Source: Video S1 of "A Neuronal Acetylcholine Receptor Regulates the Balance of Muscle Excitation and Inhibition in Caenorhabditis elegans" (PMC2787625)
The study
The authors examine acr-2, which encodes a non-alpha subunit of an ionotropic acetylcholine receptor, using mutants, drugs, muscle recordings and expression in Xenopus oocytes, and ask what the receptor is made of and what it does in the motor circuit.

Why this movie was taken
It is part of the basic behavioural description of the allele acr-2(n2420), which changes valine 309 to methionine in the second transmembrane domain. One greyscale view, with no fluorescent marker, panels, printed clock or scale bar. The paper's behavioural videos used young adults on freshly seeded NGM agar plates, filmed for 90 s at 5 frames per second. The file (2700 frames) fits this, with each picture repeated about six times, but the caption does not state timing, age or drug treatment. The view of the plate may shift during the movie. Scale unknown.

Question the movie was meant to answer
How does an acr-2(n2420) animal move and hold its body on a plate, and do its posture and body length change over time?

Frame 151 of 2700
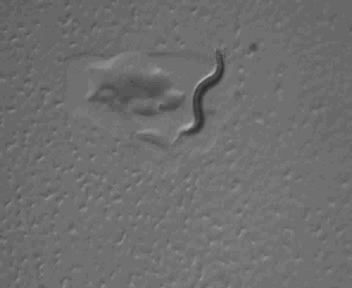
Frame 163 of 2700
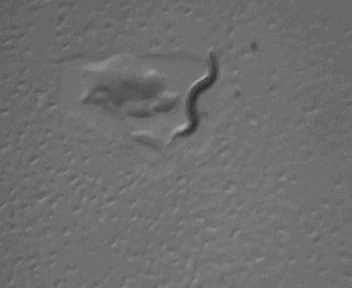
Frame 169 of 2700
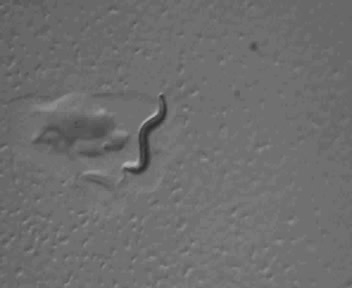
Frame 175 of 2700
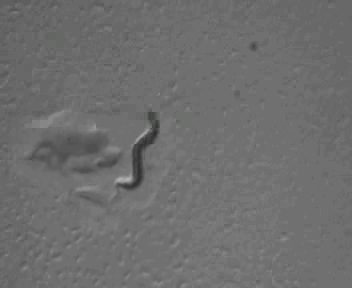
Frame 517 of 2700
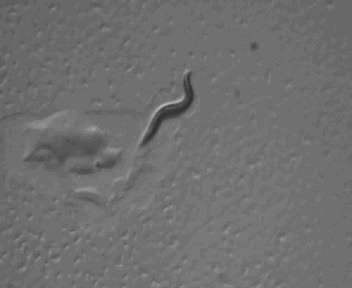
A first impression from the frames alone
Whole-body jerks recur at a fairly regular spacing of about 12 s. Seen in frames: the notes place the clearest jerks near frames 16, 371, 606, 976, 1371, about 1770, 2206 and 2506. If the recording is 90 s long, the intervals are about 12, 8, 12, 13, 13, 15 and 10 s, a mean near 12 s with modest scatter. Randomly timed events would usually give some much shorter and longer gaps. Inference: the excitatory circuit may need to recharge between bursts, for example through synaptic depression, neuropeptide feedback or slow inactivation, or a slow oscillator may gate it. Caveats: the list was assembled afterwards from one animal, and weaker candidates (the dip late in 517-811 and the bend deepening at 817-895) would break the regularity if counted.

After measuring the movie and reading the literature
Worm convulsions are real; steady beat not shown
This mutant worm does jerk again and again, as its authors describe, but a steady 12-second beat shows up only for about the eight strongest whole-body jerks under some ways of measuring, and it fades when somewhat weaker jerks are counted.

The mutant acr-2(n2420gf) carries an overactive acetylcholine receptor in its cholinergic motor neurons. Its authors named its spontaneous shrinking a 'convulsion', with Video S1 as the example. The first reader proposed that jerks recur about every 12 s and inferred a recharging circuit.

What is seen: after removing repeated pictures and masking plate shifts, all 8 listed frames lie within 15 frames of a local peak of body change. Posture snaps within about 0.2 s are plain at 371, 976, 1371 and 2216. Not all involve the whole body equally: 1770 is weak outside the head.

What speaks for a rhythm: when the body is scored in thirds, the strongest eight events are unusually even in 3 of 5 scores. In the best, 7 of 8 are listed events, with mean 11.8 s, CV 0.31, p 0.003. Across 20 tests that is about 0.06 after correction. A list as even as the reader's is also rare among subsets of the strongest peaks (5 of 13,013).

What speaks against it: 2 of 5 body-third scores show no regularity at eight events, and none of 5 is significant at twelve. All 20 whole-outline tests gave CV 0.57-1.41, though these include head sweeps. Autocorrelation shows no peak at 12 s. The reader's own refutation, loss of regularity when weaker events are included, is therefore met. A backward-nose proxy gives 13 events, 9.9/min, CV 0.78, near the paper's 9±1/min (rates also), so an eight-event list probably counts about half of the convulsions.

Limits: planted periodic jerks are recovered when the strongest real peaks are removed (median CV 0.20-0.40) but are masked when they remain (0.58-0.67). The irregular result thus cannot exclude a rhythm among the largest convulsions. About 14 s is masked, and there is one animal and one 90 s recording.

Untested: recharge, synaptic depression, neuropeptide feedback or an oscillator; nothing in this movie measures them. Head-bend locking was not significant. S2 is too short for timing.

Nearest work is the source paper; later papers on this allele report frequency, modifiers and site of origin, and one calls the contractions sporadic. I found no interval analysis in the passages read. What remains is a threshold-dependent hint that the strongest whole-body jerks of this animal are spaced apart; a steady 12 s rhythm of its jerks is not established.

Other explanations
1. The strongest whole-body convulsions are spaced by a refractory or recharge interval, with smaller ones between. For: best score 8 events, CV 0.31, p 0.003; nose-back over 4 px, shortest gap 5.0 s. Against: about 0.06 after correction, threshold-dependent, one animal. About 17%.
2. A true oscillator near 12 s. Against: no autocorrelation peak, CV 0.55 or more at 12 events. About 3%.
3. Locking to head bends (strongest components 5.3, 4.1 s): not significant, p 0.18-0.59. About 2%.
4. Jerks from plate shifts or repeated pictures: shifts lie at other frames, repeats removed. Under 3%; unmasked shifts do give false peaks near 2311 and 2606.

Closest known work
Nearest: PMC2787625 (opened): same movie, convulsions and mean rate; differs in no interval timing in what I read. PMC3642046 (opened by keyword): same allele and assay, convulsion defined as visible shortening; loss of flp-1 and flp-18 together raises frequency; no intervals in passages read. PMC7930185 (opened by keyword): calls the contractions sporadic; marked each convulsion's time blind but reports rates and body regions in passages read. PMC5102579 (opened by keyword): lgc-46(gf) lowers frequency. Found, not opened: PMC7272019, PMC7326331, PMC7351583. Left as new: only an unproven hint that the strongest jerks are evenly spaced.

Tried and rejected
Length alone as detector: jumps track loss of the pale tail from the mask. Whole-outline scores without a wider shift mask: false peaks, masked in a check. S2 as 450 distinct pictures: rejected after a comb of three-fold repeats. Head-bend locking: not significant. 12 s autocorrelation: no peak. My earlier claims that the omitted events equal the listed ones, and that hand-picking alone explains the regularity, are withdrawn: two of the four omitted events are anterior or weak, and three body-third scores show even spacing.

